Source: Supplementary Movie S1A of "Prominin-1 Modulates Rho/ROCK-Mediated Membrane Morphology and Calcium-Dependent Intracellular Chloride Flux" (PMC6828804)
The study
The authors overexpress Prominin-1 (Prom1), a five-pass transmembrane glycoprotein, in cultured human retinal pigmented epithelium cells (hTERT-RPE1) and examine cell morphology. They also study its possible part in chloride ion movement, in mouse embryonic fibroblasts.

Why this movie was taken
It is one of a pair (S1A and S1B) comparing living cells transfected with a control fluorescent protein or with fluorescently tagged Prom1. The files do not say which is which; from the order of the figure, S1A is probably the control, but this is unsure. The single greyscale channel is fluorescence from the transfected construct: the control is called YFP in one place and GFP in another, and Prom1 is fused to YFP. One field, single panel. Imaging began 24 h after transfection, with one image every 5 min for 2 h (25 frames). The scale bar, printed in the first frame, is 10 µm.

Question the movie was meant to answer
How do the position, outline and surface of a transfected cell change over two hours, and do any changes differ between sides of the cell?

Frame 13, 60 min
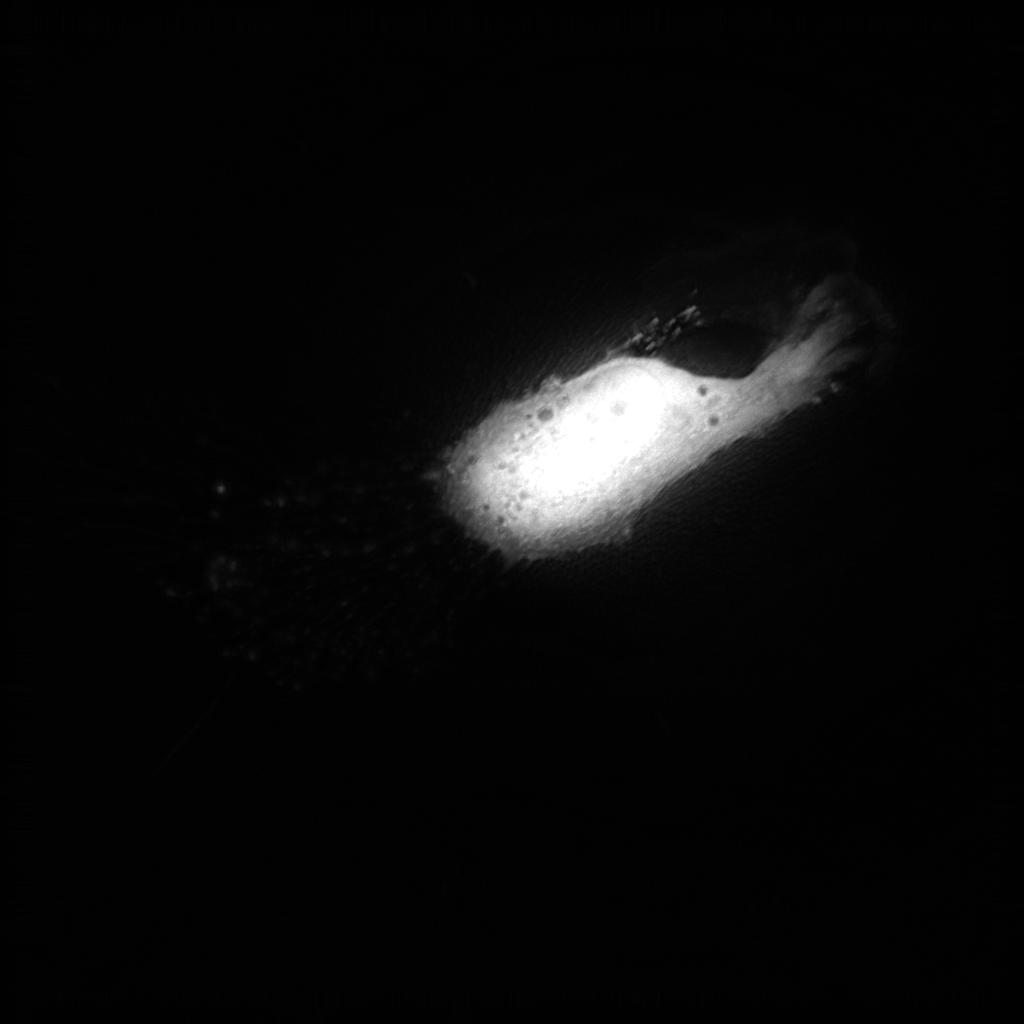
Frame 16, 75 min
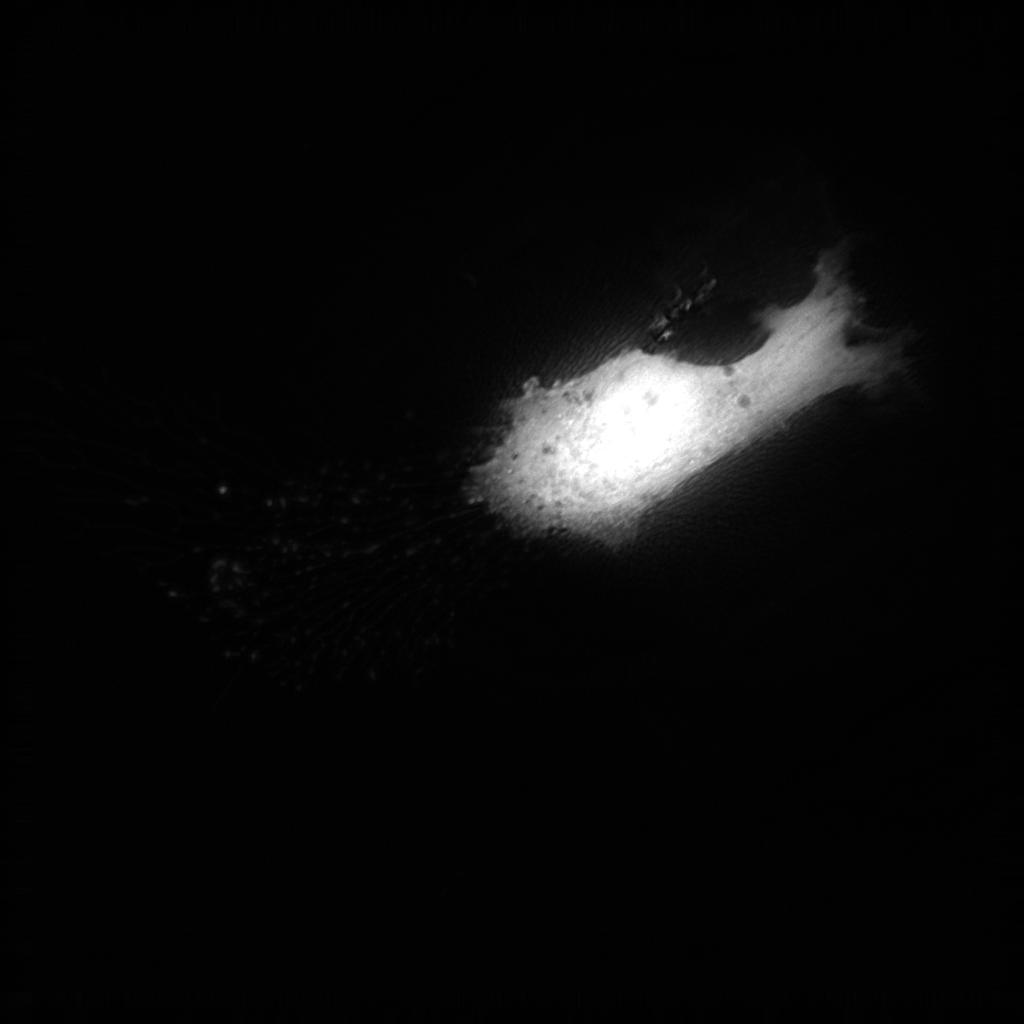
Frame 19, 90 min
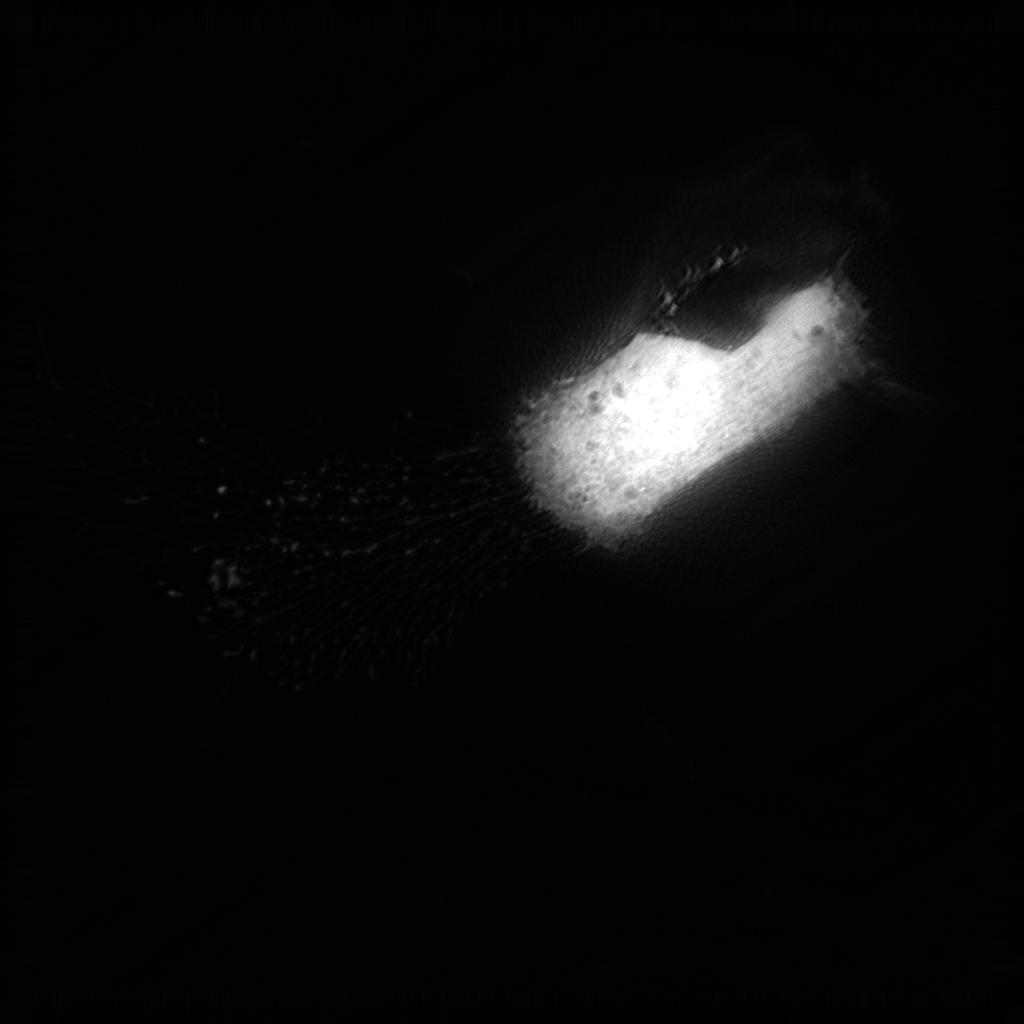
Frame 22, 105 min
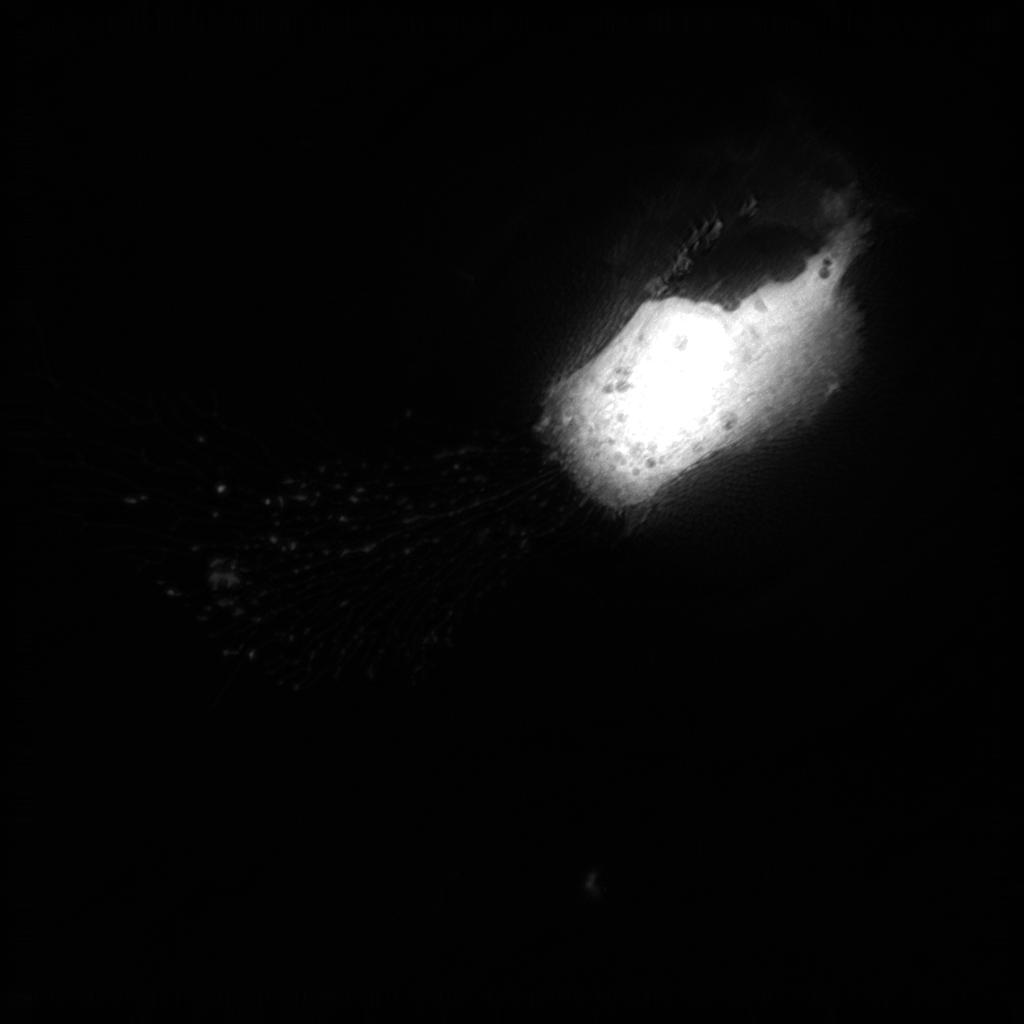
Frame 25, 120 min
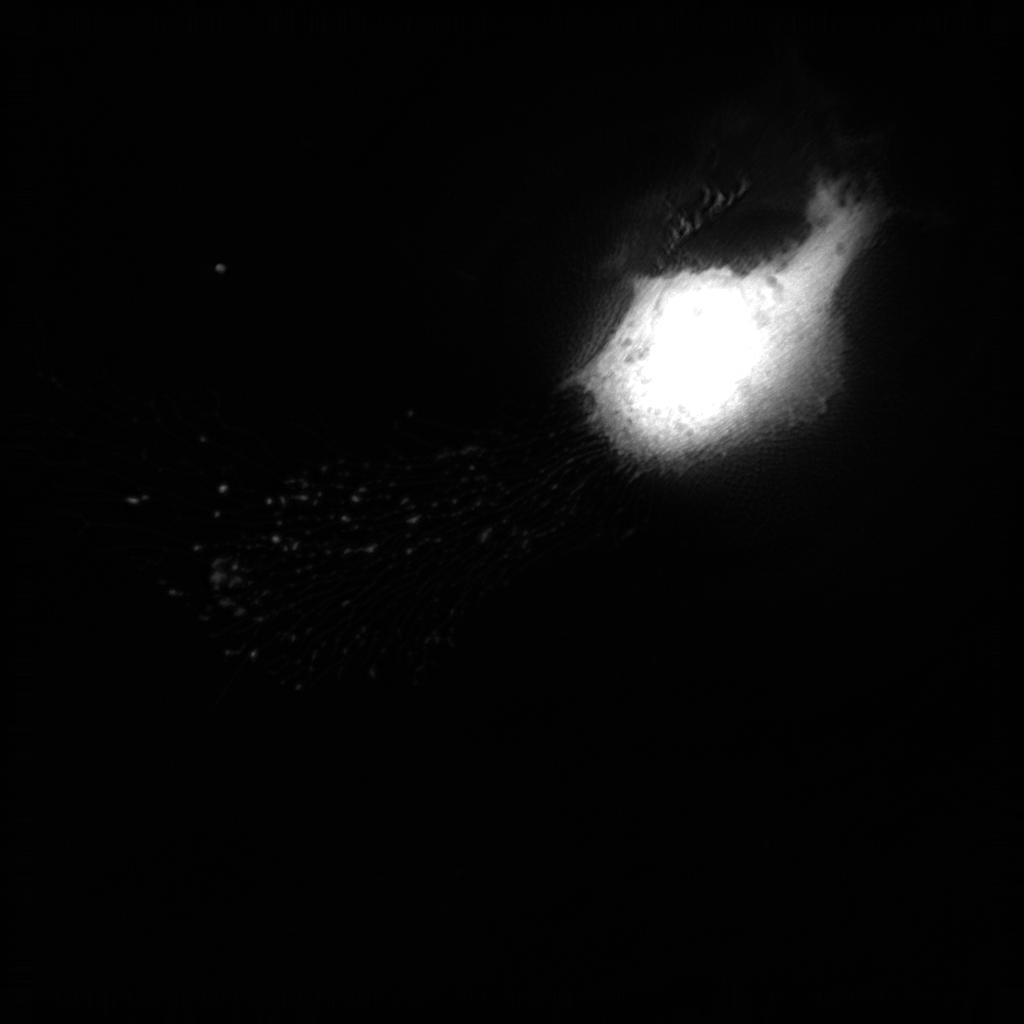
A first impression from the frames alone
Beads on the abandoned fibres become more conspicuous long after the cell has left, in a cell that is probably the soluble-label control. Seen: the spots keep their positions from about 85 to 120 min, and many stand out more strongly at 115-120 min, while the body is far away. Established: migrasomes grow on retraction fibres of other migrating cells. Inference: if the gain is real, a cytoplasmic protein must still reach the beads through thin fibres connected to the cell, or be concentrated from collapsing fibre segments. Either would mean these cells make migrasome-like bodies without added Prom1, which matters when the Prom1 cell is interpreted. Focus drift is a serious alternative, because the fibres sharpen and blur repeatedly during the movie.

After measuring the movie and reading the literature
Some beads behind a crawling cell brighten late
In one control cell, about a third of the tiny beads on the fibres it left behind (16 of 48) became over one and a half times brighter in the last half hour, while 20 of the 48 stayed nearly constant in the same images; why they brighten was not tested.

What could not be tested comes first. There is no raw z-stack, bleaching, cutting, membrane marker or second control cell, so supply from the body, true swelling and migrasome identity all remain inference. The data are one cell.

As this cell crawls to the upper right it leaves a broad fan of thin, beaded retraction fibres. It matches the control row of Fig. 1D, so the label should be soluble YFP.

The first reader saw beads becoming conspicuous late and feared focus. Both points hold in part. Focus makes the fan blink: after blurred frames 15 and 18 the median bead jumps x2.0 and x1.6. Among sharp frames a further change remains. With 48 beads picked only on frames 19-20, flux at 115-120 min over 90-95 min has a median of x1.29; 16 of 48 exceed x1.5, 20 stay within 0.8-1.25 and none falls below 0.8. Much of the common rise could be sharper focus. The inequality is harder to explain that way: it repeats in disjoint frame pairs (rho 0.59), is unrelated to position or blur sensitivity, and growers do not become more compact. Nine of 48 exceed by x1.5 their best value in frames 4-20, which span many focus states. The clearest, bead 8, rises x3.9 while beads 0, 3, 4 and 7 stay near x1.

Several measurements limit the claim. Twenty-three of 48 beads never exceed their earlier best; frame noise (0.27) is close to the spread of gains (0.33); no bead widens; frame 25 is the sharpest. In S1B, with membrane-bound Prom1-YFP, fragments show no net gain (0.94-0.97).

The best reading is unequal late filling or swelling of migrasome-like beads, about 50%. Shafts do not dim as beads brighten, which leans towards supply, but they lie near a compressed 8-bit floor. Local collection, YFP brightening through pH or chloride, and lasting focal shift remain open.

The paper does not describe the beads in the passages read. It says long fibres were not formed in control cells and plots few, short ones, yet this live control has a fan of long fibres, invisible at the printed contrast. That matters because the authors suggest some Prom1 extensions are retraction fibres. Only one control cell shows this here.

Growth of migrasomes while receiving cytosol is already reviewed and RPE migrasomes are known. What is left is a case with plain YFP and no added tetraspanin.

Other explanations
1. Focus and deconvolution: about 20% as the main cause. It explains the blinking and could explain much of the common x1.3 rise. Against it for the strongest 9 beads: higher than in all of frames 4-20 by x1.5, unchanged compactness, no link to blur sensitivity. The repeatability test does not exclude a lasting focal shift between early and late frames, with beads at different heights.
2. Local collection of label from fibre segments (pearling or collapse): about 15%. It is real bead gain without supply. Shafts did not dim, but the compressed floor makes that weak.
3. YFP brightening from pH or chloride change in sealed beads: about 10%. It fits gain without widening; untested. YFP sensitivity is established knowledge.
4. Global gain or display change: about 3%; contradicted by steady total intensity and stable beads.
5. Settling debris: about 2%; the named growers were dimly present at fixed positions much earlier.

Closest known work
Nearest opened: PMC9786993 (passages), a review stating that migrasomes on retraction fibres undergo a growth period as they receive cytosolic content from the cell body. Left as new here: only that such late, unequal gain is seen with plain soluble YFP in an RPE1 control cell without added tetraspanin or Prom1.
PMC9733225 (opened, passages): RPE migrasome formation and degeneration over time; uses TSPAN4-GFP and TGF-beta.
PMC9950420 (opened, passages): swelling then TSPAN4 recruitment, single-migrasome traces; membrane labels.
PMC11352285 (opened, passages): GFP-TSPAN4 RPE cells, cadaverine.
PMC11900186 (opened, passages): hypotonic bulges at fibre junctions, tens of seconds, gone in 3-5 min; unlike this slow gain.
PMC7617726 (opened, passages) and PMC10718147 (opened, passages): reviews; migrasomes accumulate cytoplasmic content.
PMC11776279 (not opened; search listing): prominin-1 vesicles.

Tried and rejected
Whole-tail intensity: nearly flat and dominated by haze. All-frame comparison: confounded by blur, so sharp frames 19-25 used. Late-picked beads: selection bias, so beads were re-picked on early frames; result held (median x1.29 against x1.30). Wilcoxon across beads (46 of 48 rise): not used as evidence against focus, because beads share frames. Global gain: rejected. Focus tilt across the fan: no correlation of gain with x or y. Shaft depletion: no fall, inconclusive. Bead widening: not detected, near resolution and aperture limited. Fibre counts by arcs: about 14-19 crossings at 160-240 px in four frames, 0 in blank ground; rough. S1B top region: some extreme ratios from structures entering apertures. Tracing a grower unbroken to the body: not achieved.

